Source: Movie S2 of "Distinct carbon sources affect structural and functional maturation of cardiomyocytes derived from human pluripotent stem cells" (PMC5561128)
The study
The authors differentiate human induced pluripotent stem cells (line DF19-9-11T.H) into cardiomyocytes over 15 days, then keep them for up to 20 more days in media with different carbon sources. They compare metabolism, gene expression, structure and function between media.

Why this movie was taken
It belongs to the functional tests of calcium handling and contraction. The label GFAM means glucose-free RPMI/B27 medium with galactose, oleic acid, palmitic acid and glutamine; the companion condition is standard glucose medium (GLCM). Cells were replated sparsely and grown on a soft PDMS substrate (5 kPa). Top panel: transmitted light (DIC), showing cell shape and movement. Bottom panel: the same field recorded at the same time with the calcium dye Fluo-4 AM (green, brighter when calcium rises). Confocal imaging was at 37 °C, at 100 frames per second or more; the playback speed is not stated. Not stated for this clip: day of culture, whether the cell was electrically paced (10 V, 1 Hz) or beating spontaneously, and scale.

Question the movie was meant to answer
How do calcium signal and cell length change over time in a cardiomyocyte kept in this medium?

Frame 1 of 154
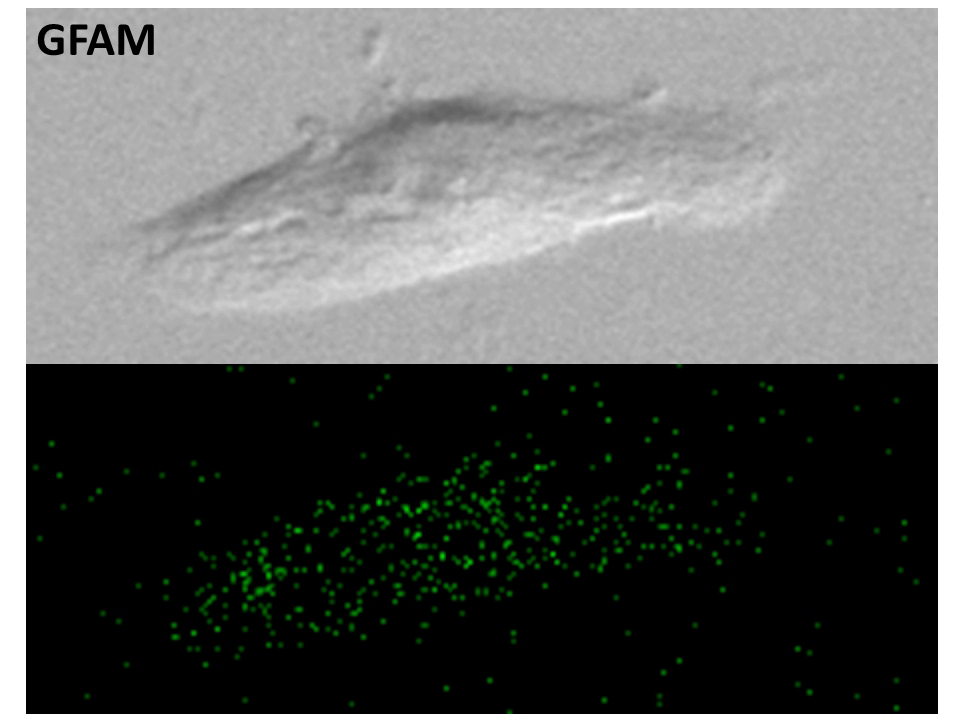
This is a single cardiomyocyte derived from human induced pluripotent stem cells, and it appears to be between beats, with low cytosolic calcium. Fluo-4 gives only sparse, dim signal over the cell body. At such low photon counts the scattered points are mostly detection noise, so I would not read them as calcium sparks. The cell is elongated and tapered, with faint streaks along its long axis that may be myofibril bundles, though sarcomeres are not resolved. This is probably its relaxed length, but one frame cannot prove that.

In cardiomyocytes generally, an action potential opens L-type channels, and the entering calcium triggers further release from the sarcoplasmic reticulum through ryanodine receptors. Calcium binds troponin C, freeing actin for myosin, and the cell shortens. SERCA and the sodium-calcium exchanger then clear the calcium, allowing relaxation. Myosin and SERCA both consume ATP, which in this glucose-free medium should come largely from mitochondrial oxidation of fatty acids, with galactose and glutamine also contributing.

The 5 kPa substrate is soft enough to yield as the cell pulls, so shortening should be visible in DIC while Fluo-4 reports its trigger. The test is how large and fast the calcium rise is, how closely shortening follows, and how completely both recover.

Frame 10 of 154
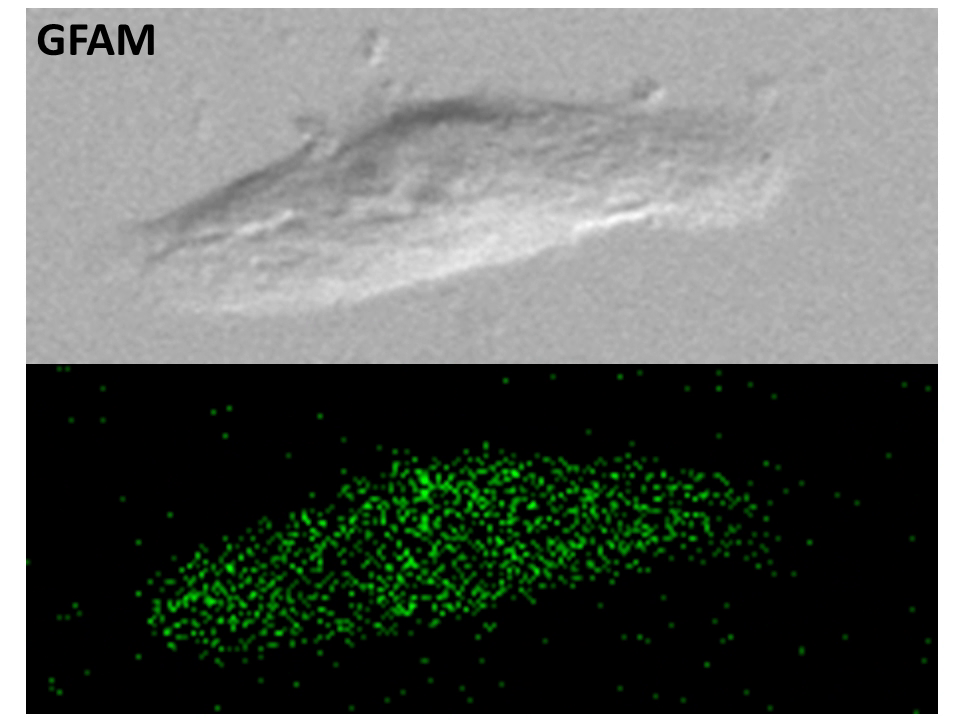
The cardiomyocyte has just fired. Its cytosolic calcium stays near the resting level through frame 9, then rises abruptly by frame 10, when Fluo-4 signal becomes much denser from one tapered end to the other. That flat baseline supports the earlier reading of a cell at rest between beats.

Calcium rises along the whole length within one frame step, with no visible travelling front. This fits an action potential opening L-type channels over the whole membrane almost together, with ryanodine receptors probably amplifying the entry. A self-propagating calcium wave would normally sweep across a cell more slowly. The trigger could be a pacing pulse or the cell's own pacemaking. The dimmer far end is probably just thinner.

The cell has not clearly shortened: both ends hold their positions, and only its internal texture differs slightly. Calcium therefore leads visible contraction, as expected while troponin C is binding calcium and crossbridges are beginning to build force.

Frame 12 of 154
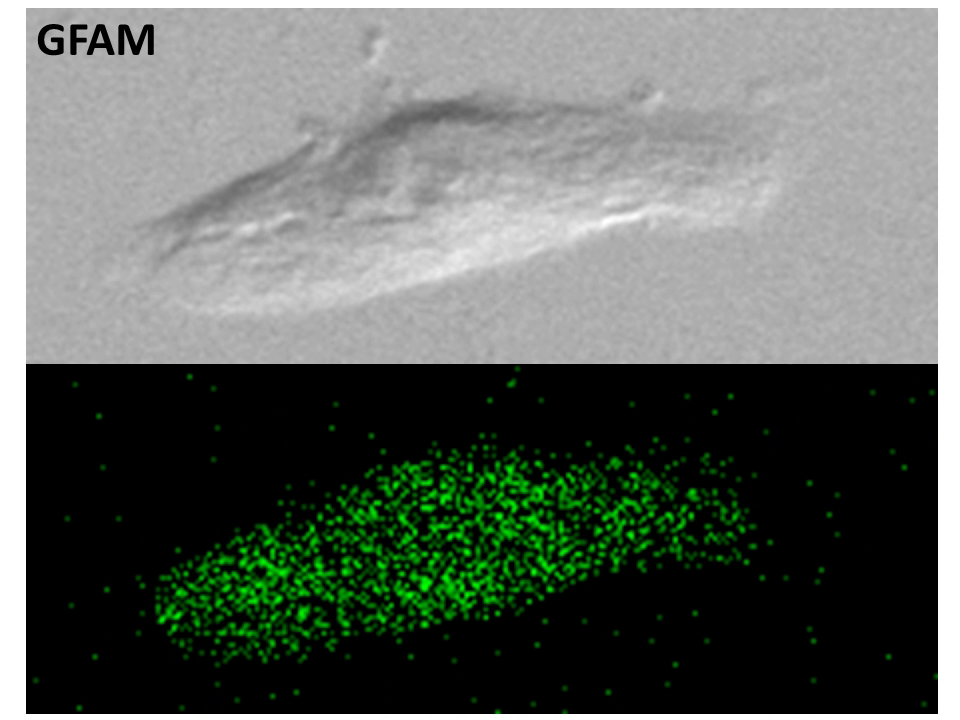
The cardiomyocyte is now shortening while its cytosolic calcium is still climbing. Fluo-4 signal, already about two thirds of the way up at frame 10, thickens again in frame 11 and reaches its highest level in frame 12. The abrupt rise at frame 10 was therefore only the first part of the upstroke, and calcium entry and release were still outpacing removal by SERCA and the sodium-calcium exchanger. Some of the extra density could come from the cell bunching up, but the shortening is too slight to explain most of it.

Both ends have already drawn slightly inward at frame 11, and the tapered end draws in further at frame 12, taking the streaks inside it along. Inward movement at both ends suggests that myofibrils are pulling along the long axis against adhesions that give on the soft substrate. The first detectable shortening trails the calcium rise by only about one frame, probably the time for troponin C to bind calcium and for crossbridges to begin building force. Simultaneous recordings in other iPSC-derived cardiomyocytes show the same order, calcium first and contraction after (PMC5754453).

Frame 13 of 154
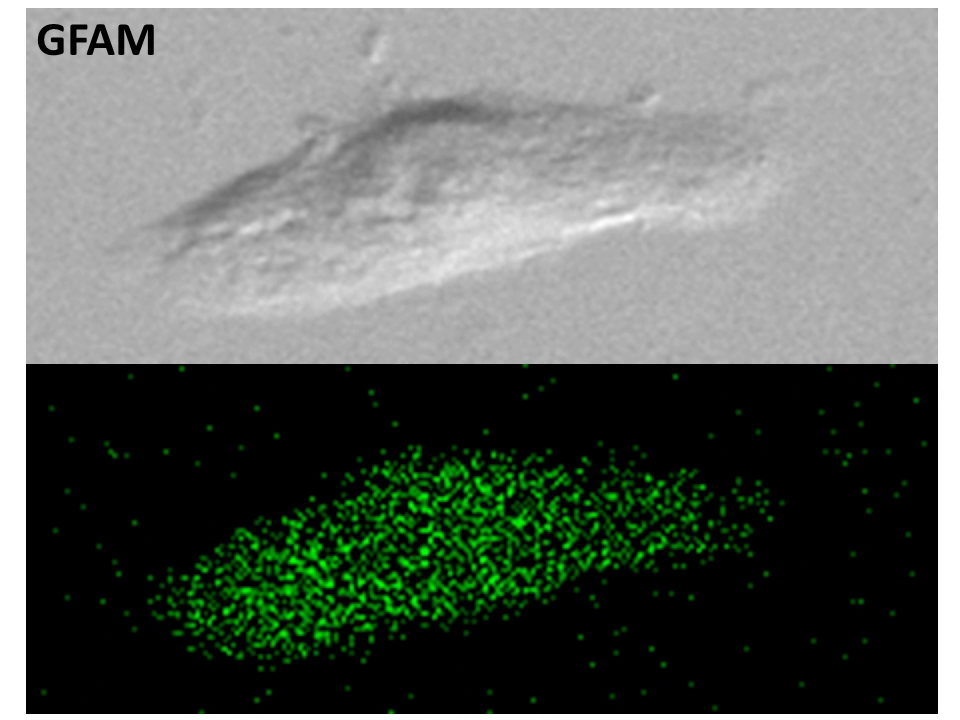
The cardiomyocyte is now well into contraction, with its myofibrils pulling both ends further inward while cytosolic calcium has stopped rising. The tapered tip and the blunter opposite end have each drawn in again, each about doubling its displacement within this one frame, and the internal streaks near the tip have shifted toward the cell centre. The cell is therefore shortening from both sides rather than sliding. A faint strand still extends beyond the retracting tip, probably a thin adherent process or stretched substrate surface.

Fluo-4 signal summed over the whole cell is no higher than in frame 12; only the region behind the tapered tip looks denser. Dye-filled cytoplasm gathering there as the end pulls in could account for that, or calcium reaching its peak there a little later. Overall, calcium influx and release have come into balance with removal by SERCA and the sodium-calcium exchanger, at least to within the noise. Shortening speeds up although calcium no longer rises, as expected if crossbridges keep cycling on filaments already activated by calcium-bound troponin.

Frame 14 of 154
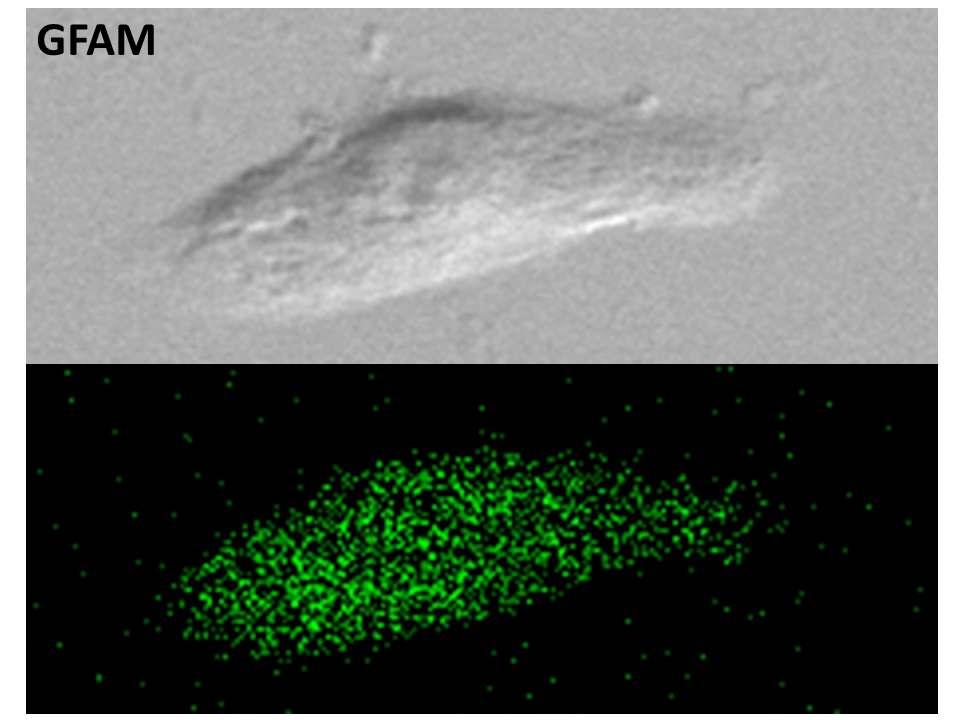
The cardiomyocyte keeps shortening while its cytosolic calcium holds near its high level, so force is still being produced without any clear further calcium rise. The tapered tip moves inward again, with the streaks behind it following, and the blunter end draws in by a smaller amount. The Fluo-4 footprint retracts at the tapered end too, which confirms that the cytoplasm itself is moving and not just the DIC shading at the edge.

Fluo-4 density over the cell body is about the same as in frame 13, supporting the idea that calcium entry and release are now roughly matched by SERCA and sodium-calcium exchange. Dye bound to calcium could also lag a small early fall, and shortening concentrates dye, so a decline that has just begun could be hidden. Shortening at steady calcium is what crossbridges would produce if troponin C stays occupied and myosin keeps cycling against the yielding substrate.

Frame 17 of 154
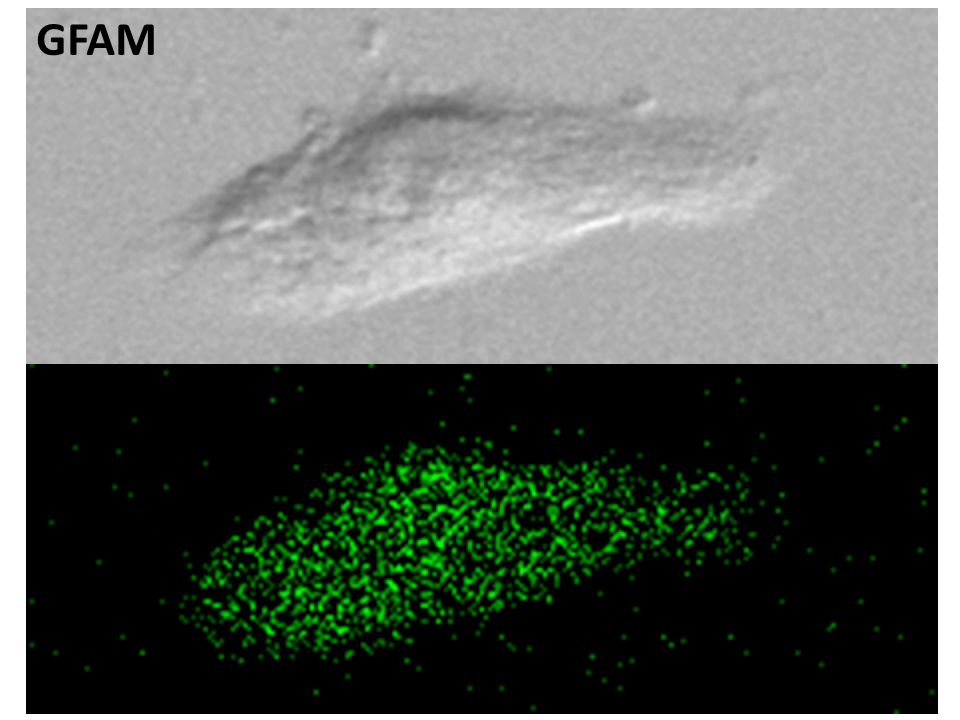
The cardiomyocyte has reached full shortening just as its cytosolic calcium begins to fall. Over these three frames both ends draw in further and then stop, with almost no movement between frames 16 and 17. The tapered end still covers about twice the distance of the blunter end, as it has throughout the contraction. Together they shorten the cell by roughly 7-8% of its length. The internal texture on the inner side of the blunter half travels almost as far inward as the tapered tip, while the blunter tip follows only part of the way. That outer region is therefore being stretched by the contracting middle, probably because it holds fewer myofibrils or is held by firmer adhesions.

Fluo-4 summed over the cell drops by about a tenth, most clearly in the tapered region, while a patch near the upper mid-cell margin grows denser. Shortening should concentrate dye, so thinning in the end that retracts most points to calcium beginning to clear there, though movement out of the focal plane could add to it. Crossbridges are probably holding against the elastic resistance of cell and substrate.

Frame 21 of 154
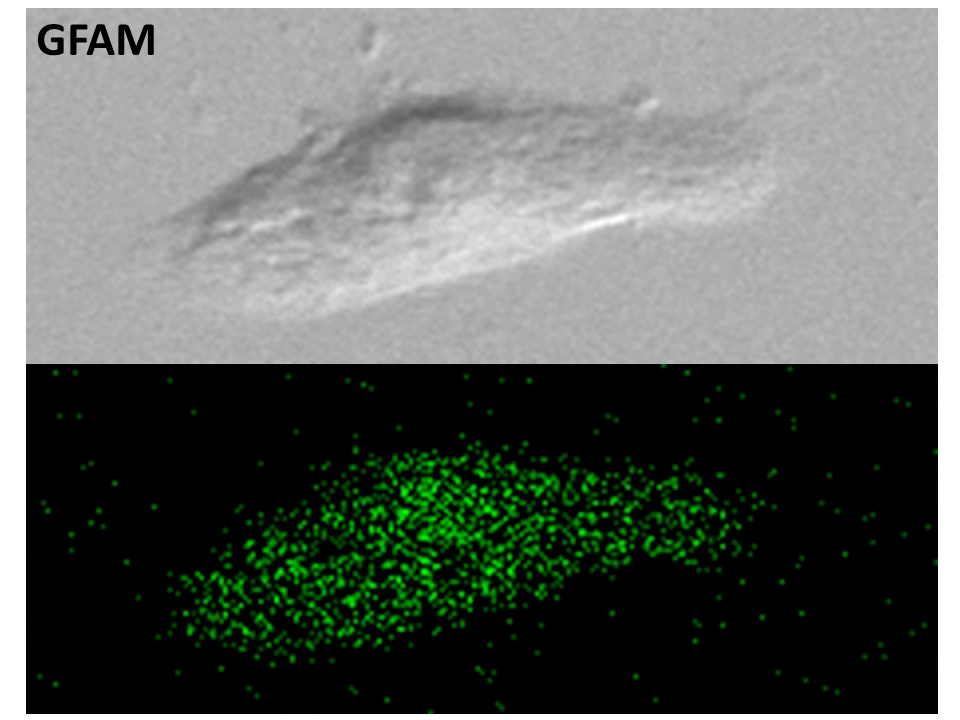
The cardiomyocyte has passed peak shortening and is relaxing at both ends as its cytosolic calcium falls. Fluo-4 signal thins steadily over most of the cell body, to nearly three quarters of its beat amplitude, and remains far above rest, so calcium removal now outpaces entry and release. The slight lengthening is too small to explain the loss by dilution. SERCA is probably pumping calcium back into the sarcoplasmic reticulum while the sodium-calcium exchanger exports some, but the movie cannot separate the two.

The tapered end, which had retracted most, creeps back outward with its nearby streaks and Fluo-4 footprint. The blunter end moves out by about as much, which is a larger share of its own smaller retraction. As calcium leaves troponin C, fewer crossbridges remain attached, so recoil of the stretched substrate and of elastic elements such as titin can probably begin to pull the cell longer. The calcium decline is slower than the abrupt upstroke, as expected when release through channels is followed by pumping. A rounded patch near the upper mid-cell margin does not fade with the rest.

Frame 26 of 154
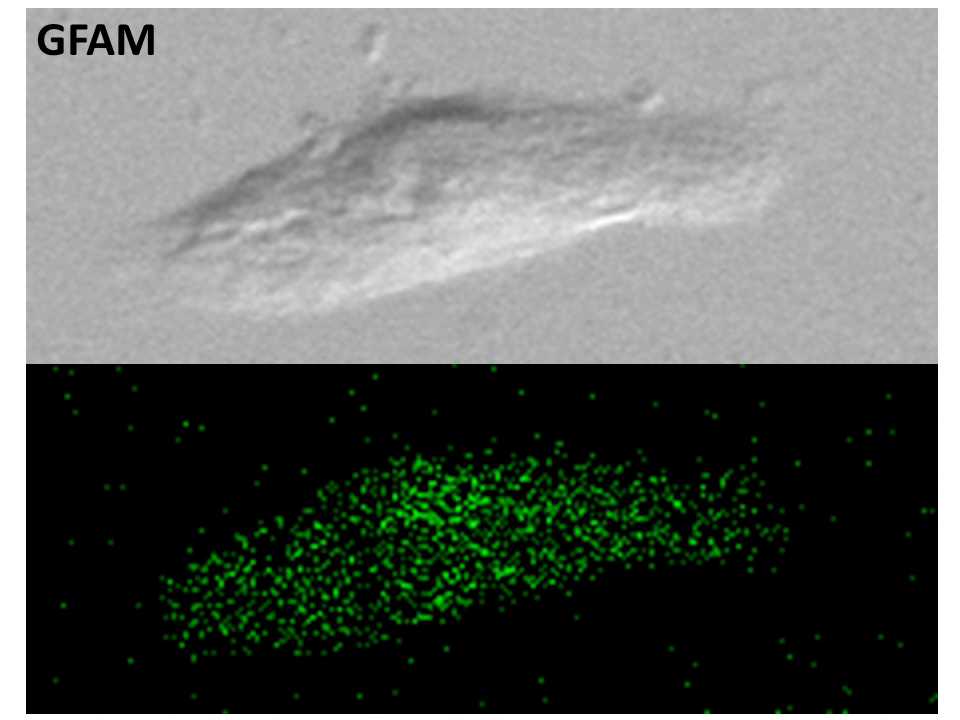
The cardiomyocyte keeps relaxing from both ends as its cytosolic calcium continues to fall. The tapered end and the streaks behind it move further outward, and the blunter end goes on extending, so that each has now undone about half of its retraction. The Fluo-4 footprint lengthens too, so the cytoplasm is being drawn back out as myofibril tension drops. Elastic recoil of the substrate and of titin probably drives this while crossbridges detach.

Fluo-4 is down to a little over half of its beat amplitude, lowest in the tapered region. Lengthening spreads the dye and may add slightly to this loss. The rounded patch near the upper mid-cell margin is different: it is still as dense as in the early plateau of the beat, while the cytoplasm around it has lost a third to two thirds of its gain. Thicker cytoplasm would fade in proportion, so slower clearance there is more likely. In other stem cell-derived cardiomyocytes nuclear calcium rises and decays more slowly than cytosolic calcium (PMC6466844), so this is probably the nucleus, but no nuclear marker confirms it.

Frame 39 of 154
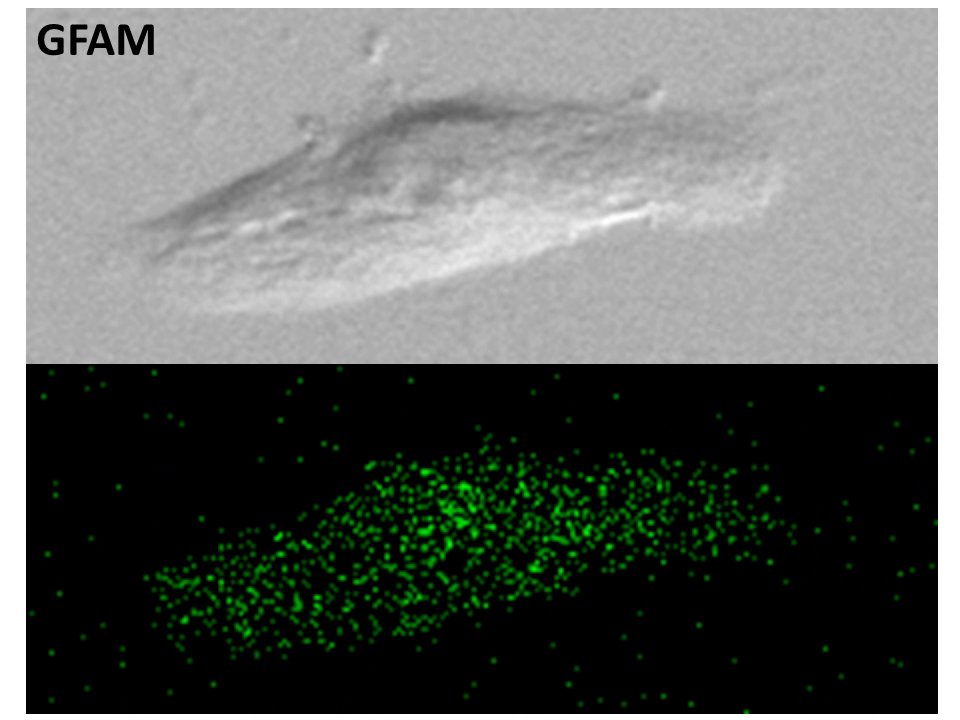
The cardiomyocyte keeps relaxing, with its length recovering further than its calcium. The tapered end and its streaks glide outward, and the blunter end follows by a smaller distance, in keeping with its smaller retraction. Well over four fifths of the shortening is now undone. This fits stored elastic strain being released as crossbridges detach.

Cytosolic calcium has fallen to about 40% of its beat amplitude, and most of that fall came in the first few of these frames; since then it has hardly declined. Force depends steeply on calcium, so a modest fall can release much of the tension. High-affinity Fluo-4 may also exaggerate the tail. Slow calcium kinetics and low SERCA expression are described in stem cell-derived cardiomyocytes (PMC4055054), but this clip cannot attribute the tail to that or to the medium.

The upper mid-cell patch has begun to fade, later than its surroundings, and still keeps roughly three quarters of its gain where most of the cell keeps between a quarter and a half. That continues to favour slower nuclear clearance over thicker cytoplasm.

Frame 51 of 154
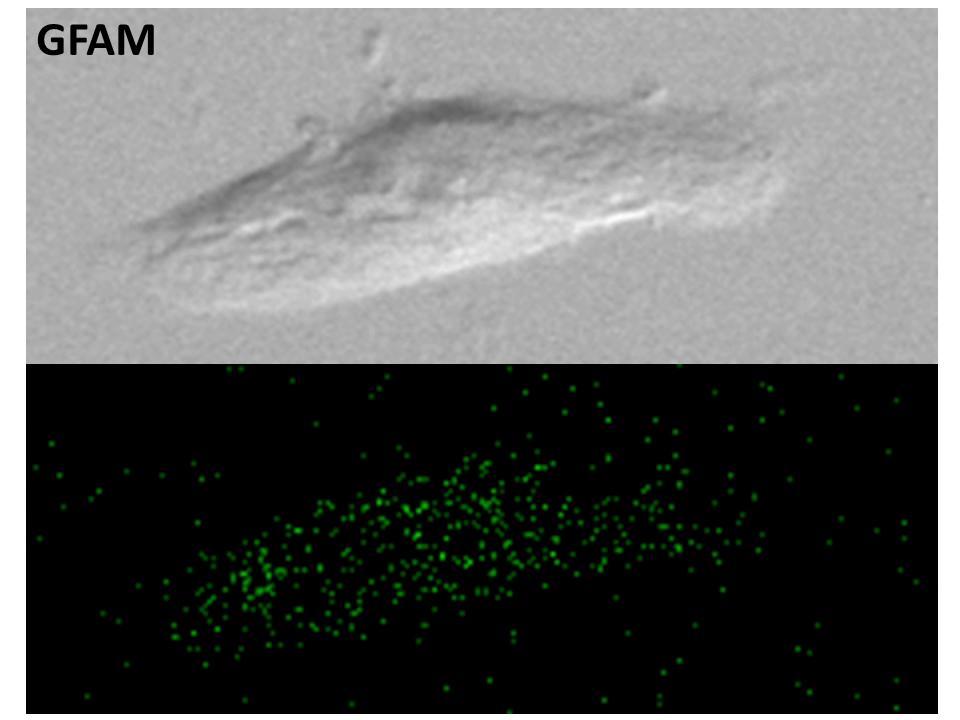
The cardiomyocyte's calcium recovery has stalled: through frame 49 Fluo-4 stays at about 40-45% of its beat amplitude with no further fall, and perhaps a very slight rise. Calcium removal is therefore only balancing residual influx, release or leak. Length meanwhile creeps the last small distance toward rest, so this much Fluo-4 signal goes with very little remaining tension. Frame 50 is the same image as frame 49.

At frame 51 the cell is abruptly back at rest, with Fluo-4 at its pre-beat level along its whole length and the lower margin of the tapered end slightly further out. This is not physiology. The image matches frame 1 down to the individual grains of dye signal, which a live recording could not reproduce, so the clip has restarted. SERCA and the sodium-calcium exchanger would in any case not produce a sudden collapse after such a long tail. The end of the decay was therefore not shown, and its duration cannot be measured.

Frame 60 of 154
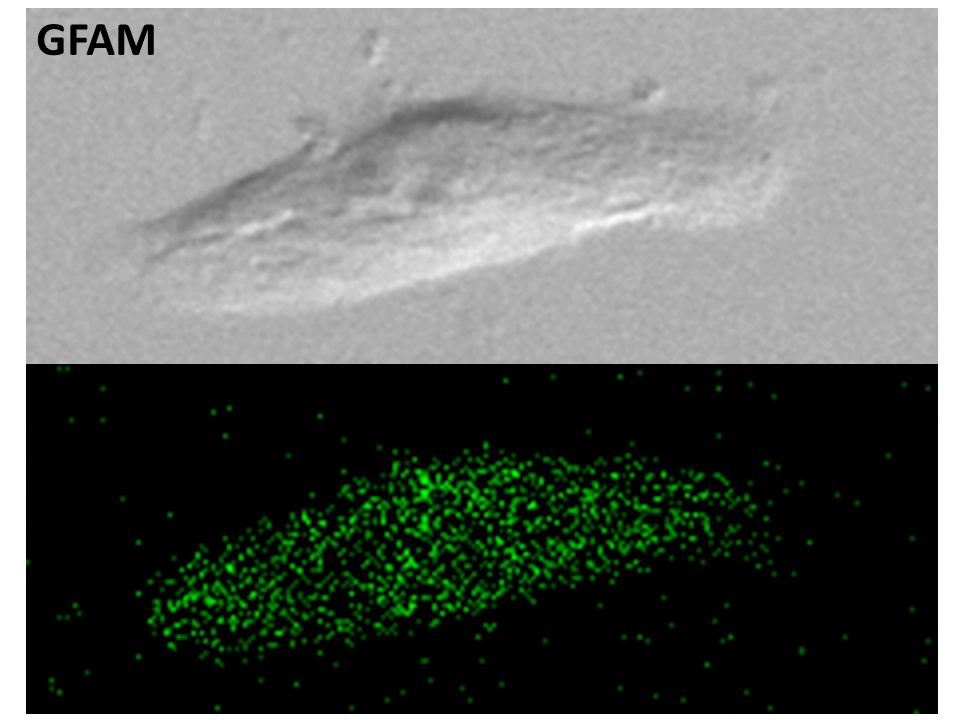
The cardiomyocyte is shown firing from rest, the same upstroke seen at frame 10. Cytosolic calcium stays low through frame 59, with any slight thickening of Fluo-4 signal just beforehand close to flicker. By frame 60 the signal is abruptly dense from the tapered end to the blunter one. The near-simultaneous rise again fits membrane-wide excitation opening L-type channels, probably amplified by ryanodine receptors; both routes contribute to whole-cell transients in other iPSC-derived cardiomyocytes (PMC3069979). Both ends still lie close to their resting positions, with only small changes in the internal streaks, so calcium leads clear shortening.

The rest after the restart lasts nine frames, exactly as before the first upstroke, and the scatter of single dye grains is the same in both. This is one recorded beat shown again. It is not an independent beat, and the spacing between the two upstrokes is not a beat rate.

